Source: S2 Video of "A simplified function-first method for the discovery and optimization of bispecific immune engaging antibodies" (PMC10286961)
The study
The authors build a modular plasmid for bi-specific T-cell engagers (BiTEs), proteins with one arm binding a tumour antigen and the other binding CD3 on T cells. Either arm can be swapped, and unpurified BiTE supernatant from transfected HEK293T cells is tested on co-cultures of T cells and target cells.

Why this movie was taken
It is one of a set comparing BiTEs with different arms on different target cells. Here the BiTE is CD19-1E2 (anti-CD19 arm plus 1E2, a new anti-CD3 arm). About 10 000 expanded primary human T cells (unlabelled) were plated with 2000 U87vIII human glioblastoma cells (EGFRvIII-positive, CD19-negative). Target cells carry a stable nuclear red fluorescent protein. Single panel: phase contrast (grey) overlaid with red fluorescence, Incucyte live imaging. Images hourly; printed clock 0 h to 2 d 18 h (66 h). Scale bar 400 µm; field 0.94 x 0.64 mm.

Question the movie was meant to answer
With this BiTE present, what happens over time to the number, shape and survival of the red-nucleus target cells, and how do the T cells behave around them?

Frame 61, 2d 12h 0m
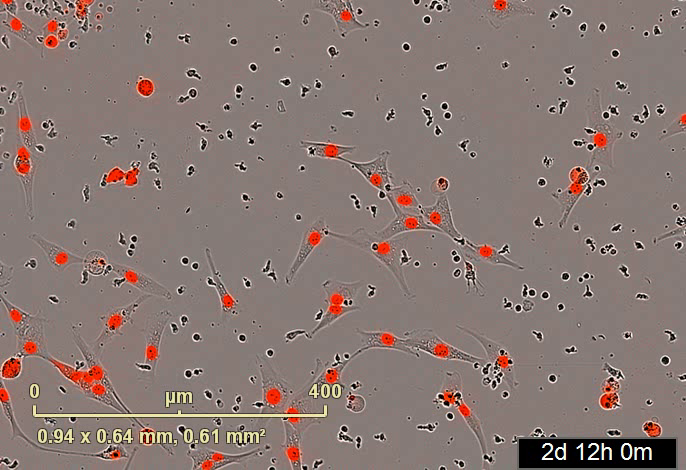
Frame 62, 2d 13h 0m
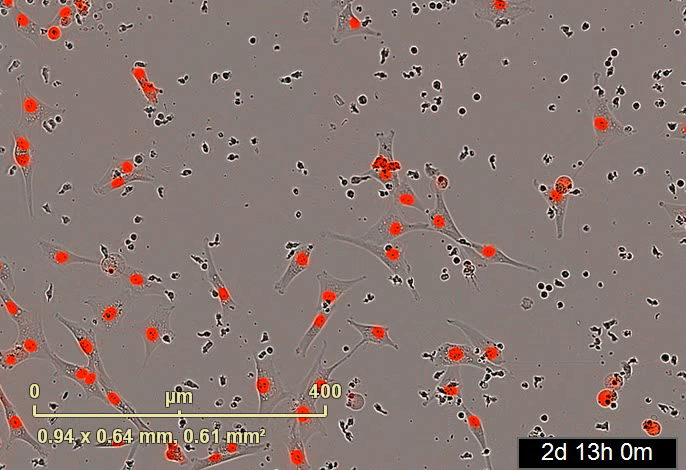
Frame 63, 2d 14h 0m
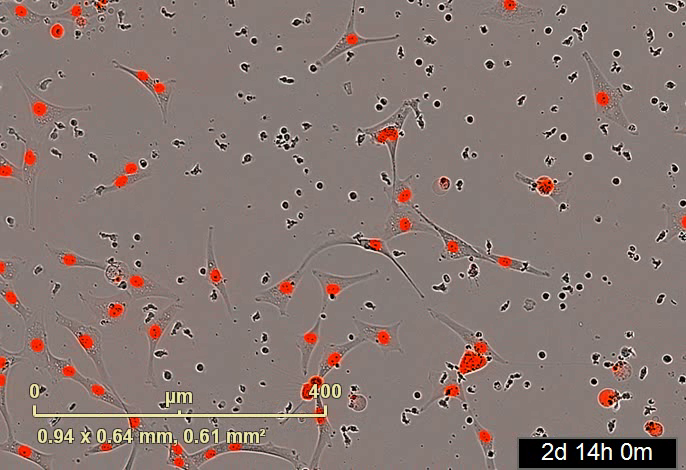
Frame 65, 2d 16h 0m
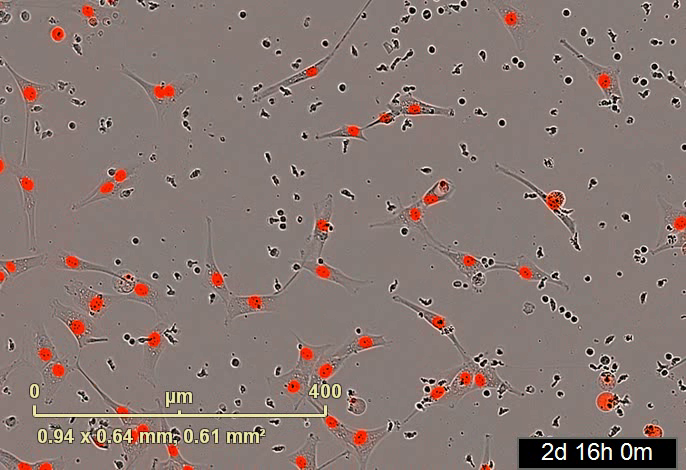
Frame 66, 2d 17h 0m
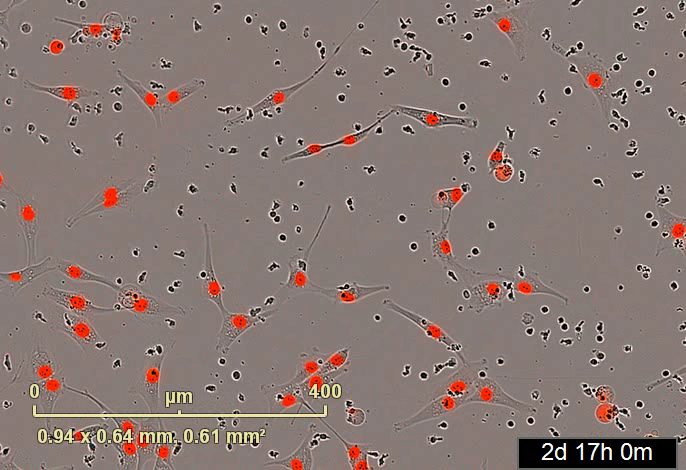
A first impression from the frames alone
A division beside T cells may have ended in a binucleate cell instead of two separate daughters. Seen: two separate red-filled bodies at 60 h become two compact nuclei by 61 h. Through 66 h these nuclei stay side by side within what looks like one spindle-shaped outline. They overlap at 65 h and separate slightly at 66 h. Other daughters of the same period, such as the high-left pair and the isolated central pair, move apart as distinct cells within a few hours. Inference: the cleavage furrow may have regressed, or abscission may be delayed. T cells touched both halves during division, so mechanical interference is possible but unproven. The notes counted this as a completed mitosis. Closely overlapping sisters would look the same.

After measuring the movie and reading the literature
Slow-parting daughter nuclei; failed division not shown
After one brain-tumour cell divided, its two nuclei stayed side by side for the last five hours of the movie, longer than in the eight daughter pairs used for comparison, but the images cannot show whether this is one cell with two nuclei or two overlapping cells.

The question was whether a glioma cell that divided with T cells touching it failed to finish and became one cell with two nuclei. Deciding that needs a membrane or midbody label, images past 66 h and cultures without T cells. None exists here, so the interpretation cannot be settled.

The event is real. A flat spindle cell with one nucleus (frames 57-60) becomes two red-filled lobes joined at a constriction at 60 h, with T cells against the outside. From 61 to 66 h two equal nuclei stay 12-26 um apart, touching at 65 h. The file's last frame repeats the one before.

Compared with other daughters, this pair is slow. Of eight comparison pairs chosen by eye in this movie and S1, seven were more than 50 um apart five hours after division, and none stayed within 26 um throughout. That counts for a shared cell. But the look itself is not proof. Two of the eight had close or touching nuclei hours after dividing and then parted. One is the very pair the first reader called normal: it sat at 12-13 um in what looked like one outline before reaching 64 um. The other, in S1, had separated, touched again at five hours and parted at six, so it matches only the snapshot, not the continuous closeness. A crowded main-movie pair, not counted, was also close for four hours. In the target, several ridges run along the left process at 65 h, but no clear boundary can be read between the nuclei. I put overlapping daughters or late abscission near 65% and a two-nucleus cell near 30%.

A T-cell cause is weaker. A T-cell-like body lies in the cleft at 61 h, but local counts of 1, 1 and 3 are near the 1.9 expected by chance, and both S1 pairs with up to six nearby gave two separate daughters. These are single cells, not rates. S3 and S4, where targets die, gave no scored pairs.

The paper plots red area only and shows this condition growing normally (Fig 4F); I found nothing on divisions. Two-nucleus cells from objects lodged in the furrow are known, late parting by crawling is known, and neighbours mistaken for two-nucleus cells are a recognised pitfall.

Verdict: the prolonged closeness stands for one pair; failed division is possible but unproven, and a T-cell role is untested. Interest is low.

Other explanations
(1) Binucleate cell by furrow regression, about 30%. For: the longest continuous proximity of the nine pairs, one apparent outline, nuclei moving as a unit. Against: early constriction, several ridges, and lookalikes that parted; a line profile found no clear boundary either way.
(2) Binucleation or delay caused by T cells, about 2%, a sub-case of the above and untested. For: T cells at the outer sides at frame 61 and a T-cell-like body in the cleft at frame 62. Against: T-cell-like objects within 25 px were 1, 1, 3 before, at and after division (about 1.9 expected at random); S1 pairs 20 (6, 5, 6) and 61 (6, 3, 3) had more and still gave two separate daughters, 2 of 2.
(3) Display or tracking artefact making the two nuclei, about 1%: two nuclei are plain in frames 62-67. The near-saturated red overlay and compression do hide any membrane.

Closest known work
Nearest: PMC4910772 (opened): live imaging shows long carbon nanotubes, and cited work asbestos, lodged in the contractile ring giving binucleate cells. Same: a body in the cleavage plane and a two-nucleus look. Different: rigid fibres, 5-min confocal imaging, outcome followed. PMC5823655 (opened): delayed abscission in fibroblasts usually ends in separation by migration; binucleate cells move as one unit. Same: lingering daughters. Different: suspension-treated cells. PMC11755469 (opened): neighbouring mononucleate adherent cells mistaken for binucleate when only nuclei are labelled, the main pitfall here. PMC9816111 (abstract only): entosis-like process disrupting mitosis in mouse cortex. Left as new: only an unproven T-cell cause in one cell; no paper on it was found in the six searches, which does not prove absence.

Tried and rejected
Single-to-double nucleus division finder gave few events and crashed on S4; replaced by red-filled-cell candidates checked by eye. Linking lost overlapped nuclei at frame 66; replaced by two-cluster splitting. In the last tracking run the S1 telophase-32 seed jumped to a neighbour (117 um at 1 h), so its 52 um at 5 h is from a check. A search for pairs within 27 um for 5 or more frames gave 2 runs in main (one the target) and 6 in S1; it mixes sisters, neighbours and debris, so is not a rate. An S1 pair at frames 58-61 that I earlier used as support is withdrawn: its sisterhood is unknown and at frame 62 one red mass replaces both nuclei, so it may be neighbours or a binucleate cell entering mitosis. T-cell counts miss objects lying on red.

